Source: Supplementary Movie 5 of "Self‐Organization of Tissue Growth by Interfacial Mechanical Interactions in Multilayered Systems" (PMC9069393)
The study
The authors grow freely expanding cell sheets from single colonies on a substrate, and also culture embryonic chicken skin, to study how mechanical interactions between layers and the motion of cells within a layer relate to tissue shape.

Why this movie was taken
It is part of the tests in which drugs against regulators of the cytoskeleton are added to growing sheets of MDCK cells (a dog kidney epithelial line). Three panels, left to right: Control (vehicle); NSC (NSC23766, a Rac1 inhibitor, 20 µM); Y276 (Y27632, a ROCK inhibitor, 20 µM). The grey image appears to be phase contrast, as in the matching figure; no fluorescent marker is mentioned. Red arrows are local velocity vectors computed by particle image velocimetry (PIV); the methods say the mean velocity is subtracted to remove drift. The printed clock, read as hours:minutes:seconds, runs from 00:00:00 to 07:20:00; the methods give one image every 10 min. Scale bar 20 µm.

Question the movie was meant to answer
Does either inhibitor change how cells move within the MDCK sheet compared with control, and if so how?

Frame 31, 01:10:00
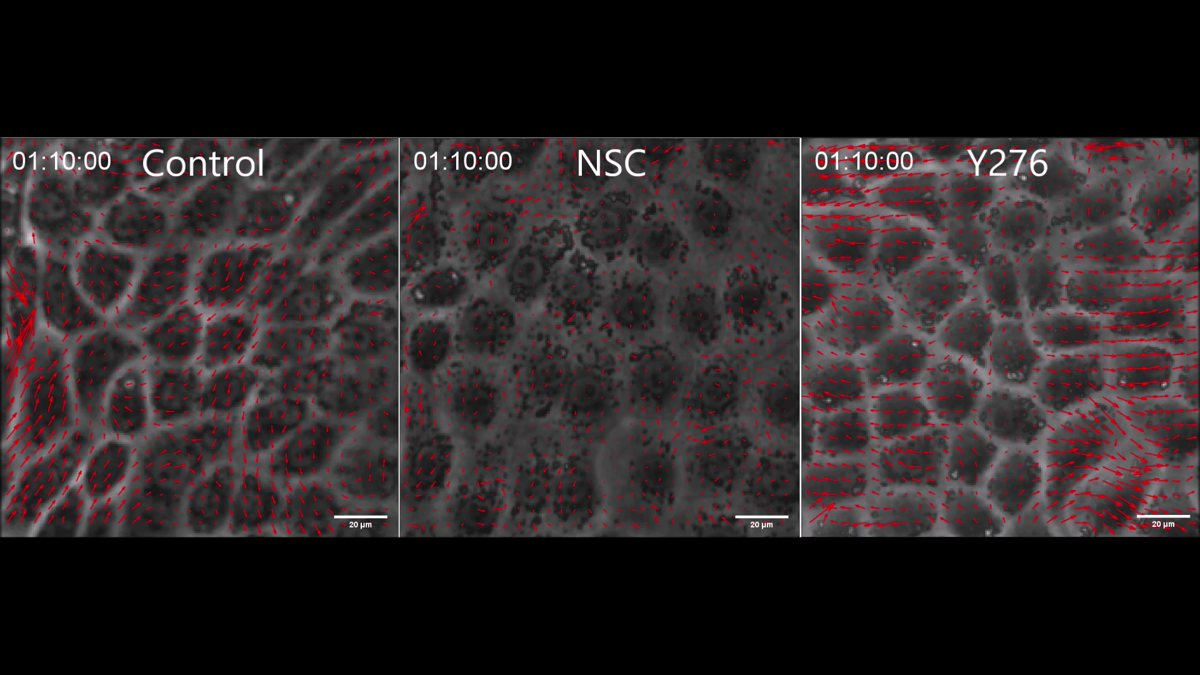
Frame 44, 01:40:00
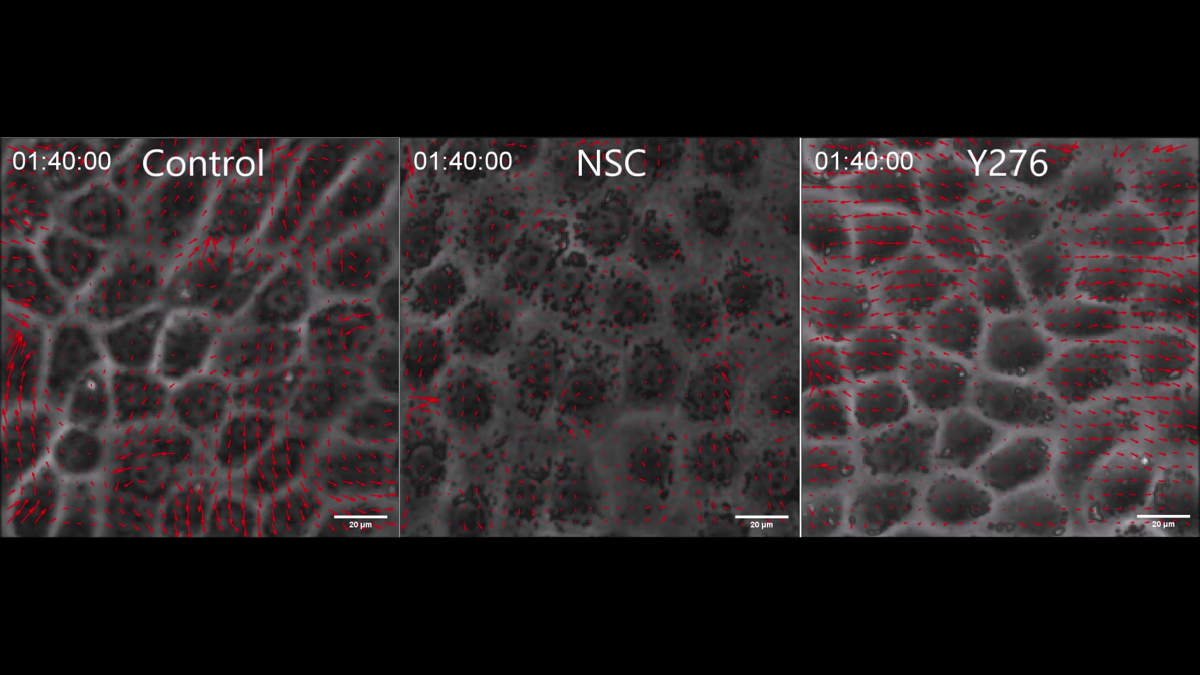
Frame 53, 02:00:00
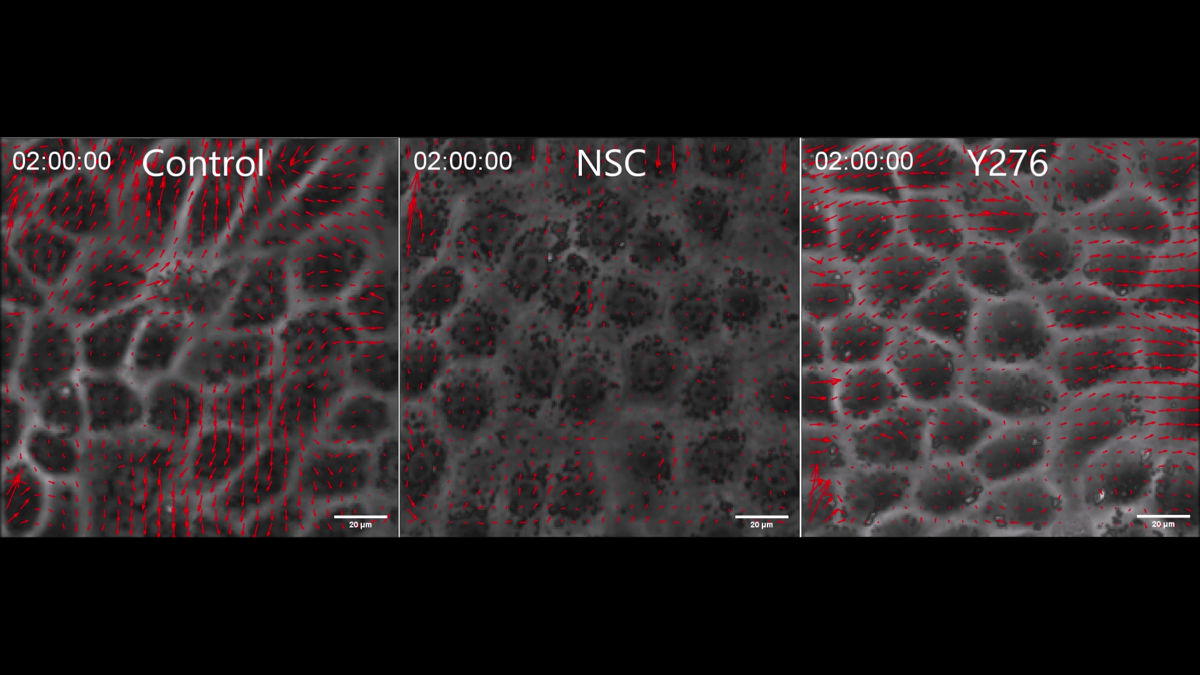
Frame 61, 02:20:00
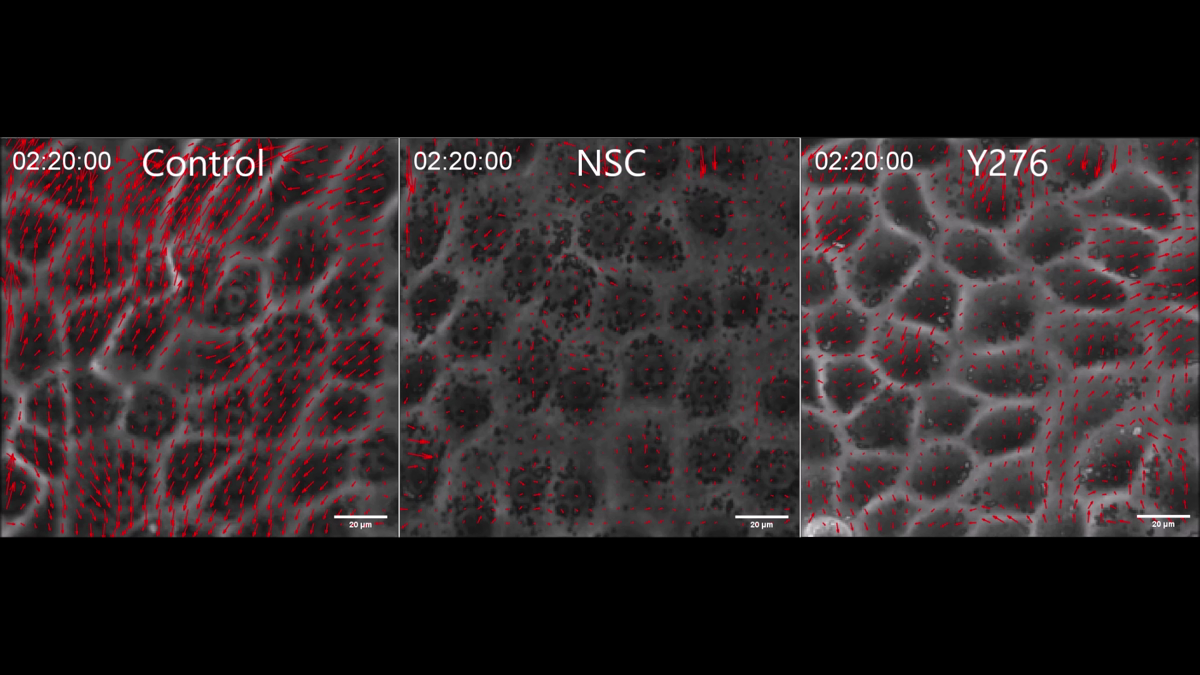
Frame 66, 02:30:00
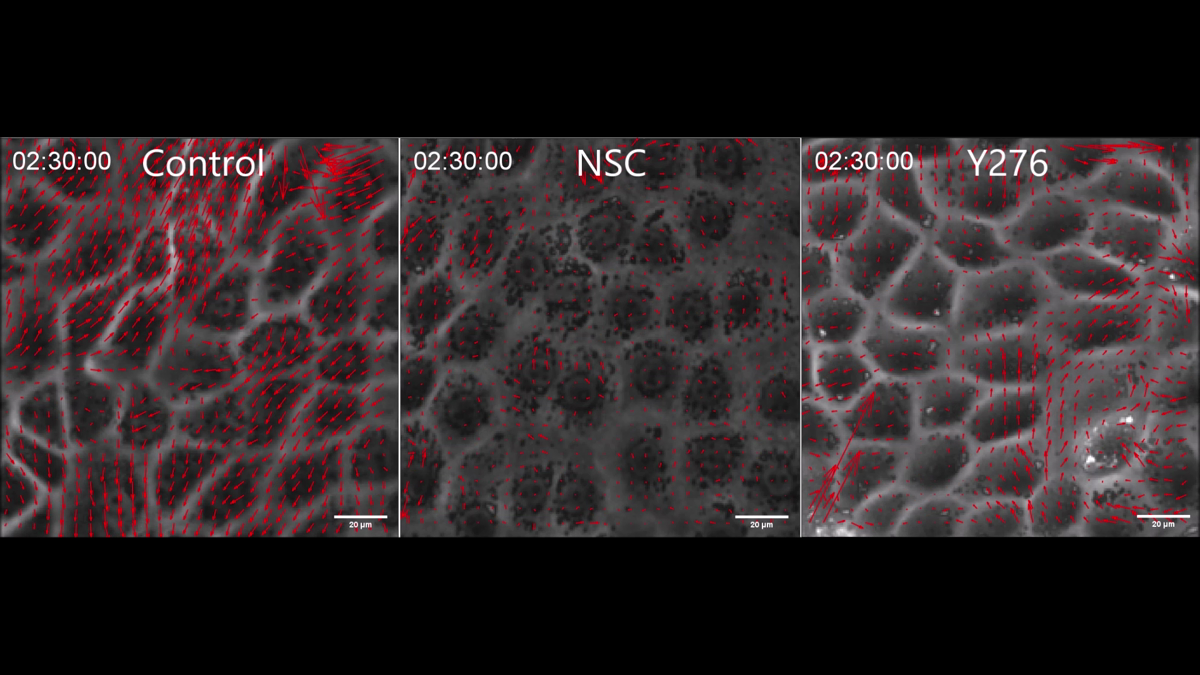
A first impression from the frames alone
Local flow direction turns through almost every heading in sequence, then seems to turn back the other way. Frames: notes treat these streams as separate events, but read in order the dominant local heading changes progressively. It runs outward (01:00-02:00), toward the upper edge (02:20-02:30), inward (02:40-03:00), down (03:30-03:50), then down and outward (04:00-04:30). From there it goes down-inward (05:00), inward (05:20), up (05:50-06:10) and outward again (06:30-06:50). The first circuit turns in one sense and the second mostly in the other, each taking roughly two to three hours. Knowledge: confluent MDCK sheets can show velocity oscillations lasting hours, attributed to coupling between elastic stress and cell polarity. Inference: with ROCK reduced, the sheet may act as a soft elastic layer whose polarity keeps rotating instead of reversing along one line. This would also explain why its motion is coordinated over the same distance as control but keeps its direction for less time. Random re-routing in one small field is the main alternative.

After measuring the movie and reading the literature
Turning arrows reflect a stretching and shrinking sheet
In one kidney-cell sheet given a ROCK inhibitor, the arrows at one side swing through all headings and back, but the swing is no more than chance gives, and it accompanies about two cycles of cell swelling and shrinking, roughly three hours each, of a kind the paper already plots for one untreated cell.

The reader saw the flow beside a large pale cell, in a kidney-cell sheet given a ROCK inhibitor, swing through nearly every heading and then return. In this one field that is right. I erased the printed arrows, measured motion afresh from the 45 distinct images, and found nearly the same order. The heading goes about once round and once back. Uniform drift does not create it: the velocity difference between right and left turns too. Masking a rounded, apparently dividing cell leaves it, and 9 of 12 overlapping moving patches follow it; 3 do not.

The proposed meaning, a polarity that keeps rotating, is not supported; polarity itself was never measured. The sense reverses and the net angle is 9 degrees. Randomised signals with the same spectrum and no handedness turn as far about three times in four. Full turns also occur in 47% of control and all Rac1-inhibited boxes. By the reader's own test, an unbiased wandering angle, the idea fails. The arrows also hide a shared motion holding 54% of velocity power, which helps set the two sides against each other.

What stands out instead is a pulse. The field expands and contracts twice, at +44 to -32 percent per hour, with a period near three hours; 0 of 4000 noise series matched its autocorrelation peak. This holds in 1 of 3 panels; control and Rac1-inhibited fields show no significant peak. Cell size, measured separately, goes from about 430 to 670, to 500, to 730 square micrometres (r=0.83). The first expansion is mainly sideways, the second more vertical. I infer that changing stretch and shear turn the side's heading. Against this, a uniform gradient explains only 37% of the residual motion, and the last outward heading comes without expansion. Irregular flow clearly contributes.

The pulse is of a known kind. The source paper plots one untreated MDCK cell whose area swings with peaks near 170 and 390 minutes, while one HeLa cell stays flat. Movie 3 shows irregular expansion and contraction in MDCK and almost none in HeLa. Hours-long oscillations in MDCK sheets are published. For the inhibitor experiment the paper gives a snapshot and rms speed.

Left open is whether ROCK inhibition makes pulsation more coherent. It is stronger across this field than in control, but control's left half varies more than the inhibited one's, and there is one field per condition. Several longer fields would be needed.

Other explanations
1. Rotating polarity (the reader's idea), about 5%. For: full smooth turns. Against: the sense reverses; phase-randomised non-chiral surrogates with the same spectrum reach equal or larger angular range 78% of the time (76% in the claimed window), equal smoothness 21-23%, all eight headings 68-84%; raw velocities likewise unexceptional (range p 0.36-0.48). Full turns also occur in control and NSC. Polarity was not measured.

2. Random re-routing of correlated flow, about 30% as the whole account. For: the turning statistics do not differ from it, and 63% of residual variance is not a uniform gradient. Against: divergence is more periodic than AR(1) noise, and cell area agrees with it. AR(1) is only one null.

3. Stage drift or mean-subtraction artefact, about 3% for the turning itself. The drift-free right-left difference turns, and cell area pulses. Mean subtraction does shape the display and sets the two sides in opposition.

4. Local cell event, a contributor at most (about 10%, may overlap with the others). A cell beside the pale cell rounds up at 2:30 and appears to divide by about 3:50-4:40, during the inward and downward phases. Masking it leaves the sequence, but neighbours' response is not excluded.

5. PIV error: rejected by high correlation, the synthetic test and agreement with the printed arrows.

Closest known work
Nearest: PMC9069393 (source; opened, passages and Fig 5b): area swings of one untreated MDCK cell, about 3.7 h between peaks by eye. Same kind of pulsation. Left as new: only that one sheet given Y27632 does this across a 150 um field, with side headings turning.

PMC6235569 (opened, passages): spontaneous and shear-induced hours-long inward/outward oscillations of MDCK, blocked by blebbistatin. Same: slow oscillating MDCK motion. Differs: one axis, defined device, no cell-area change matching the period; myosin, not ROCK, inhibited.

PMC5990758 (opened, passages): MDCK velocity waves, period about 2 h, density in antiphase at up to 4% crest to crest; its introduction cites radial modes and global rotation reversals in confined epithelia. Same: slow velocity and density waves. Differs: linear front, much smaller density swing.

PMC7498264 (opened, passages): tissue-spanning vortices in freely expanding MDCK. Differs: spatial vortices, not one place's heading over time.

PMC7075903 (opened, passages): swirl-like correlations from uncoordinated persistent motility coupled to elastic modes; compatible with ordinary turning.

PMC13404738 (opened, passages): Y27632 with TGF-beta1 in gap closure of MEC1 cells. Differs: no pulsation in the passages read.

PMC9943890 (listing only, not opened): rotation of T84 colonies.

From memory only, not found by search: MDCK cell-volume and contraction-elongation oscillation papers and later pulsation work; leads, not tests.

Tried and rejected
Treated the turning as an artefact of mean subtraction: rejected, it persists in the raw region and in the right-left difference, though altered. Treated it as the dividing cell alone: masking leaves it. Looked for a preferred sense: none, net 9 degrees over the claimed window. Looked for turning unlikely by chance: none. Looked for the 3 h peak in control and NSC: not significant, p=0.29 and 0.36. Movie 3 is sampled at 40 min by its clock with lower match quality, so no period is claimed there. Cell areas come from automatic watershed without hand correction; only trends that agree with divergence are used.

